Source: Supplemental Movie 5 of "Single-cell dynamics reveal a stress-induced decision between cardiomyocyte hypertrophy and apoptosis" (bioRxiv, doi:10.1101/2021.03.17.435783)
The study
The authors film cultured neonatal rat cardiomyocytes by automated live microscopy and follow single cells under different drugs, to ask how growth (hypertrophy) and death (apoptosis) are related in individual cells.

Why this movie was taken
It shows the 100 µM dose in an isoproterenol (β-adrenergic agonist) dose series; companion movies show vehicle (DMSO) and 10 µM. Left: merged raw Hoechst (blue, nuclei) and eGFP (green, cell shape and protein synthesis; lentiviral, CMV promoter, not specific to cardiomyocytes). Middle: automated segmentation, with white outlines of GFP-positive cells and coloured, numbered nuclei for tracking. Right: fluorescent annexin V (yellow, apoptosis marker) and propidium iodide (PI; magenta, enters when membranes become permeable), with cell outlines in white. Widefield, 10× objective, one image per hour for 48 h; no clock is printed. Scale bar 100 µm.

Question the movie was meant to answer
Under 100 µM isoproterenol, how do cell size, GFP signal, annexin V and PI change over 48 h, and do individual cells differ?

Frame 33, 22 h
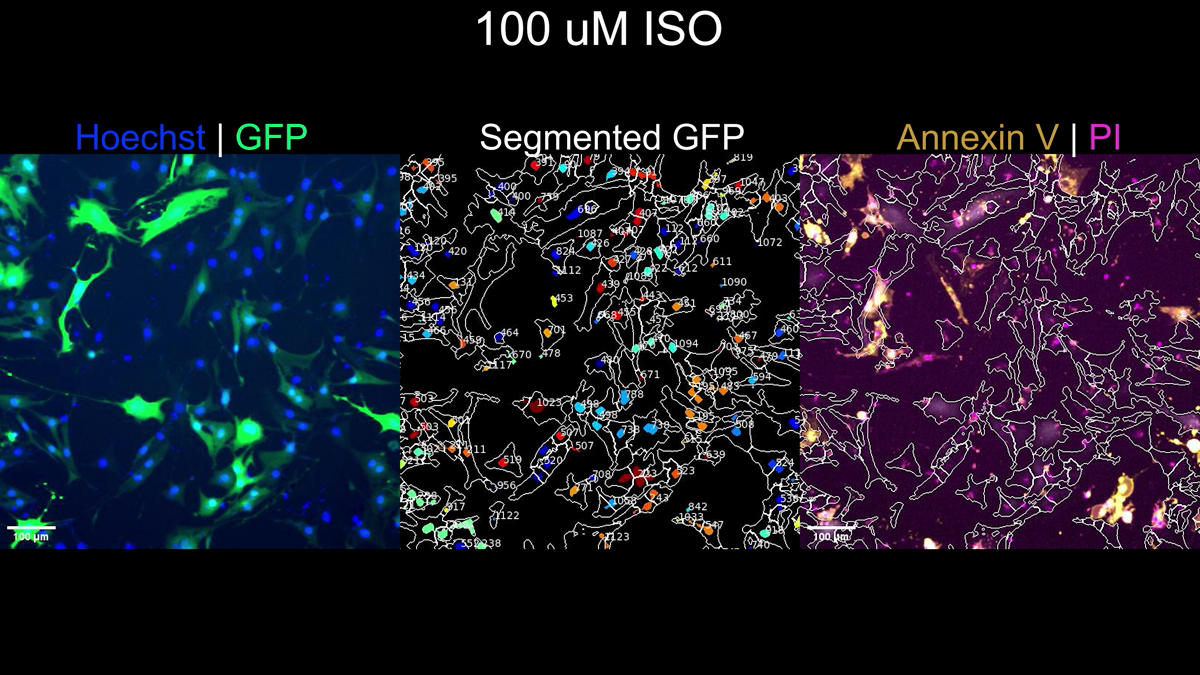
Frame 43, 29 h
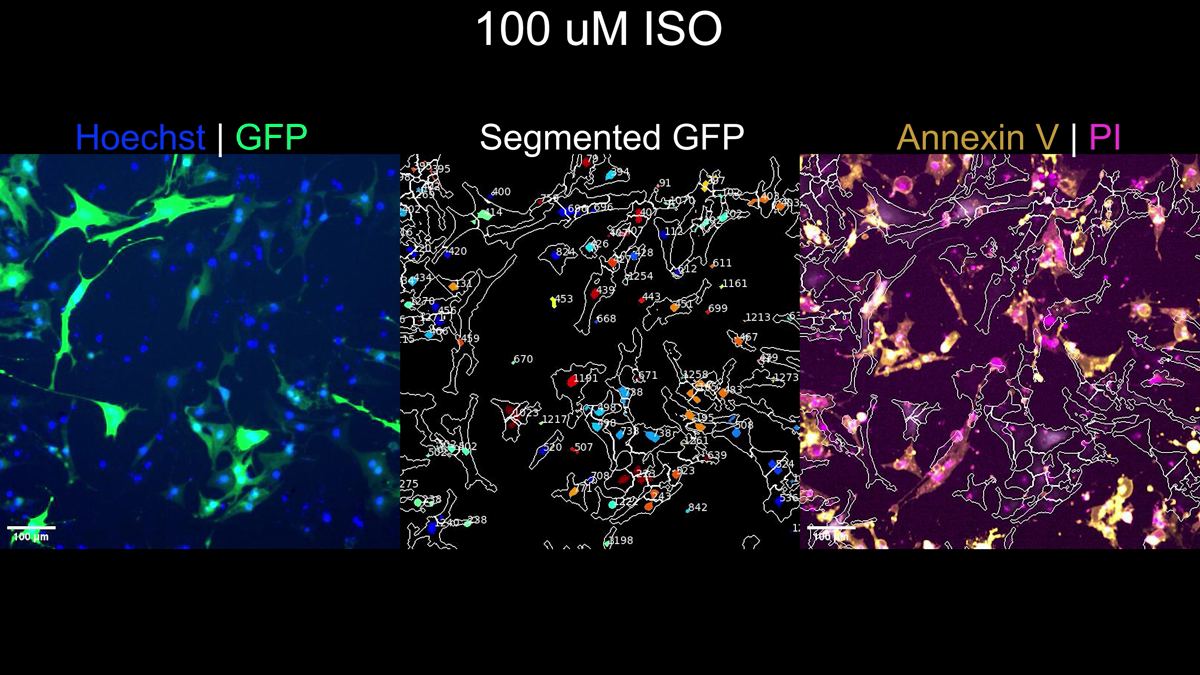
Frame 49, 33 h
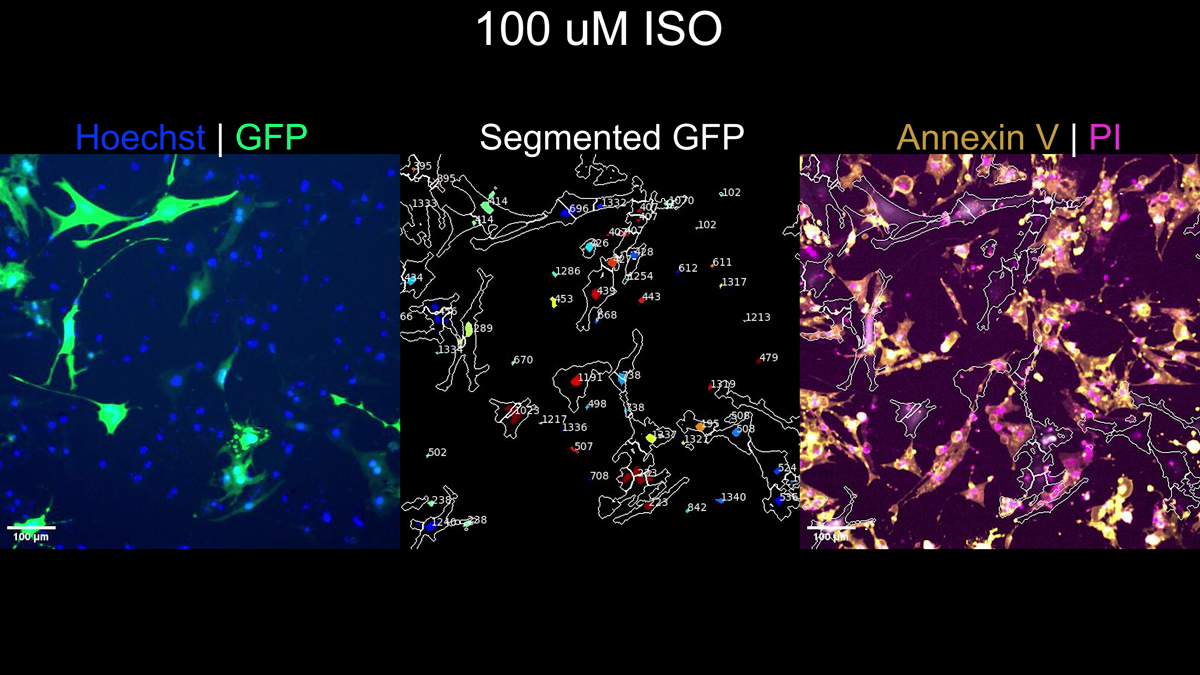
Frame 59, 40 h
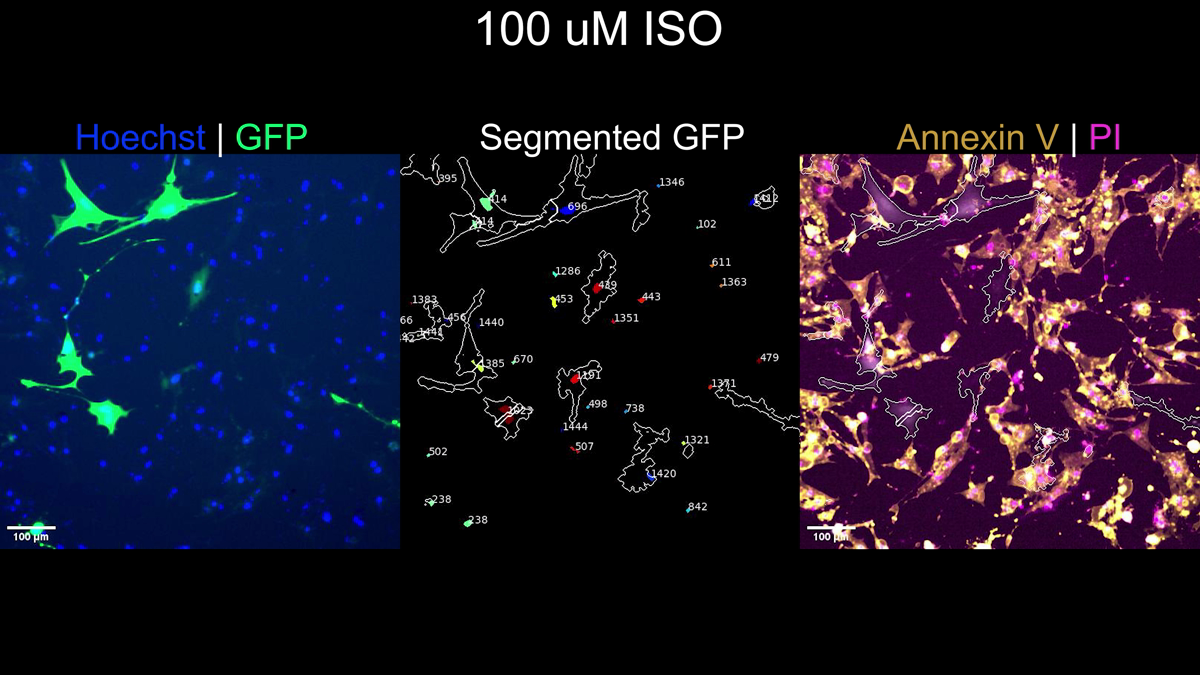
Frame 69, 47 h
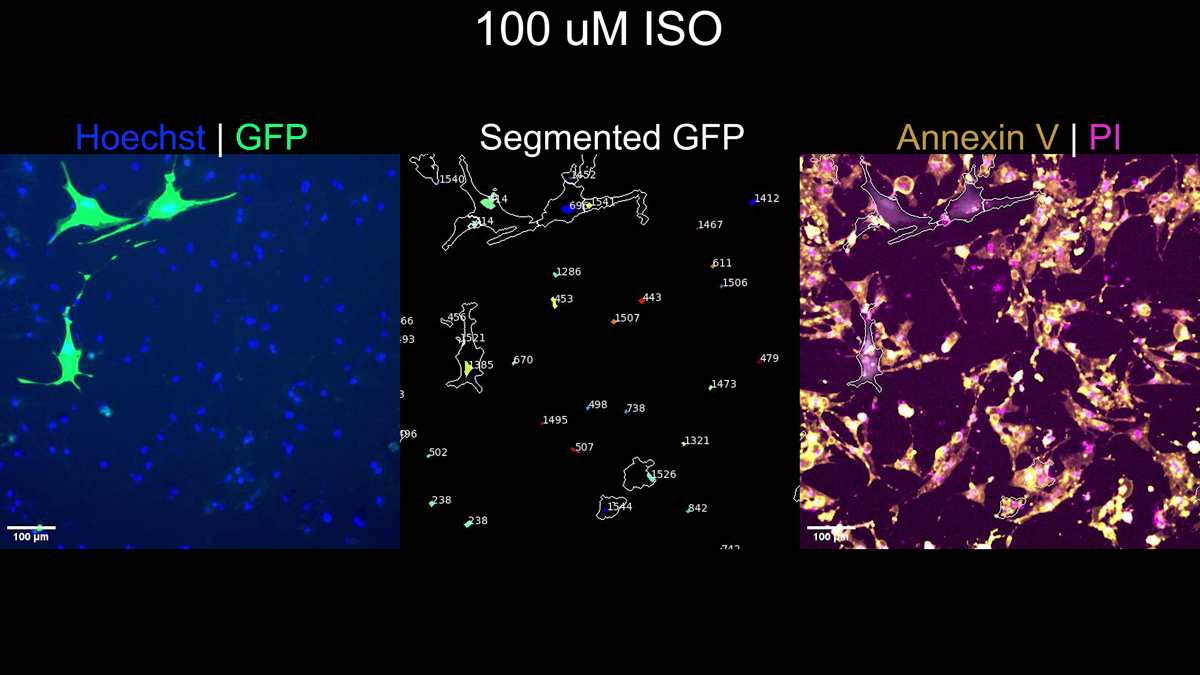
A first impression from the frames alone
Death changes order: scattered annexin V-first deaths give way to a PI-first, GFP-losing wave. Seen: before about 22 h, dying cells shrink, fragment or gain annexin V while still holding GFP, for up to about 3 h in the right-edge cell. From about 27 h, PI and GFP loss come with or before strong annexin V in many cells. Established: PI entry and loss of cytosolic GFP report membrane failure, and annexin V can then bind inner-leaflet lipid. Inference: membrane rupture becomes the main route late, for example through permeability transition or necroptosis, or apoptosis runs into secondary necrosis faster than hourly imaging resolves. A study that counts annexin V as apoptosis would merge the two routes.

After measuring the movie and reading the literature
Late high-dose deaths are leaky and fast
In one film of heart cells in very high isoproterenol, deaths after the first day mostly involved sudden leakage of the cell's green protein together with entry of a death dye, and in 43 of 73 timed deaths no annexin V rise was visible the hour before.

What cannot be shown comes first. The claimed switch of PI/annexin order within this movie is unproven: only seven early deaths could be ordered (2 PI first, 3 same hour, 2 annexin first; p=0.60 against late ones). The cause is untested.

What is seen is a leaky late wave. From 24 h on, of 105 newly annexin-positive patches, PI came first in 33, in the same hour in 24, after annexin in 16, and never passed threshold in 32. GFP changes most clearly: about 96% remains two frames after annexin onset in early deaths, 22-27% in late ones, and late GFP half-loss falls in the PI frame in 51 of 59. In the clearest cells PI spikes as GFP collapses, then annexin fills a largely unchanged outline; early examples bleb and still glow green.

Several measurements cut against a pure PI-first reading. PI-first falls from 44 to 18 of 86 events as the annexin threshold is lowered. Asked whether annexin was above its own noise the hour before PI, 30 of 73 late events say yes and 43 no. So the wave is mixed, and apoptosis that reaches rupture within an hour fits a large part.

Controls still separate it, imperfectly. Annexin was up before PI in 80 of 98 staurosporine events, 29 of 36 at 10 uM and 38 of 46 with phenylephrine, but in only 9 of 25 late vehicle events. Staurosporine also drifts towards same-hour entry late, and its order blurs at a high annexin threshold. Annexin depletion is unlikely, since that field binds more annexin. Nuclear size and neighbour clustering do not discriminate.

The paper reports part of this: a rapid GFP drop without area loss 'upon apoptosis', and A5-/PI+ necrosis raised about 4% at 100 uM. It describes no late change of mode, and Figs 5, 6 and SF8 score A5+/PI- only. Its population curves have annexin well ahead of PI, so this field may be unusual; no second 100 uM movie exists here. Caspase-3 inhibition reduces scored deaths, one point per group.

The nearest opened paper, PMC10915131, already shows isoproterenol-induced necrosis with necroptotic signalling in mouse hearts and cytotoxicity by LDH leakage in neonatal rat cardiomyocytes. New here is only the hourly single-field sequence. Its use is a caution, by inference: hourly annexin scoring at 100 uM may count some ruptured cells as apoptotic.

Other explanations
1. Apoptosis running to secondary necrosis within the hour (about 0.4). For: A5 already up before PI in 30/73 and 24 same-hour events; caspase-3 inhibitor lowers A5+/PI- at 100 uM, one plotted point per group (growers 0.32 to 0.22 in Fig 5F). Against: 43/73 with no A5 first; STS 80/98 show A5 first.
2. Display artefact: A5 black level hides weak label (background green 46 to 4). For: threshold dependence; STS ordering blurs at threshold 100. Against: STS has the same floor; sub-threshold test still separates it; GFP change does not use A5. About 0.2 for order, low for GFP.
3. A5 depletion or slow binding late. Against: more A5 area under STS (0.28 vs 0.21); half-rise 0-1 h in STS, 10 uM and 100 uM. About 0.1.
4. Non-cardiomyocytes: GFP is not cell-type specific; identity unseen. Open.
5. Field or well effect. Neighbours die close in time (3.19 vs 4.63 frames, p<0.001), but STS (3.20 vs 4.82) and 10 uM (p=0.025) cluster too. Open: one field.

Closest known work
PMC10915131 (opened by keyword) is nearest: isoproterenol causes necrosis with RIPK1-RIPK3-MLKL activation in mouse heart and LDH-measured cytotoxicity in neonatal rat cardiomyocytes, both reduced by rapamycin; it states that apoptosis and necrosis are both main modes. Same: lytic death under isoproterenol, including this cell type. Differs: bulk assays, no single-cell order or timing. What is left as new: only the hourly order of GFP loss, PI and A5 in one field, and its contrast with STS and 10 uM.
Abstract only, not opened: PMC10377582 (necroptosis and pyroptosis in isoprenaline Takotsubo rats), PMC4726729 (26; toxin necrosis), PMC5261025 (34; kinetic annexin method), PMC5908099 (31; review).

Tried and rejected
Within-movie change of PI/A5 order: too few early ordered events (7), p=0.60. 'Annexin absent before PI in the whole wave': rejected, 30/73 already rising. Nuclear area as a sign of necrosis: not discriminating. Neighbour clustering as specific to the wave: rejected. DMSO as a clean contrast: rejected on the z test, 9/25 late. Artefact checks: repeated frames removed (7); white outlines in-filled with some residue (12); scale-bar events excluded from checks but present; A5, PI and unmixing settings varied (21).

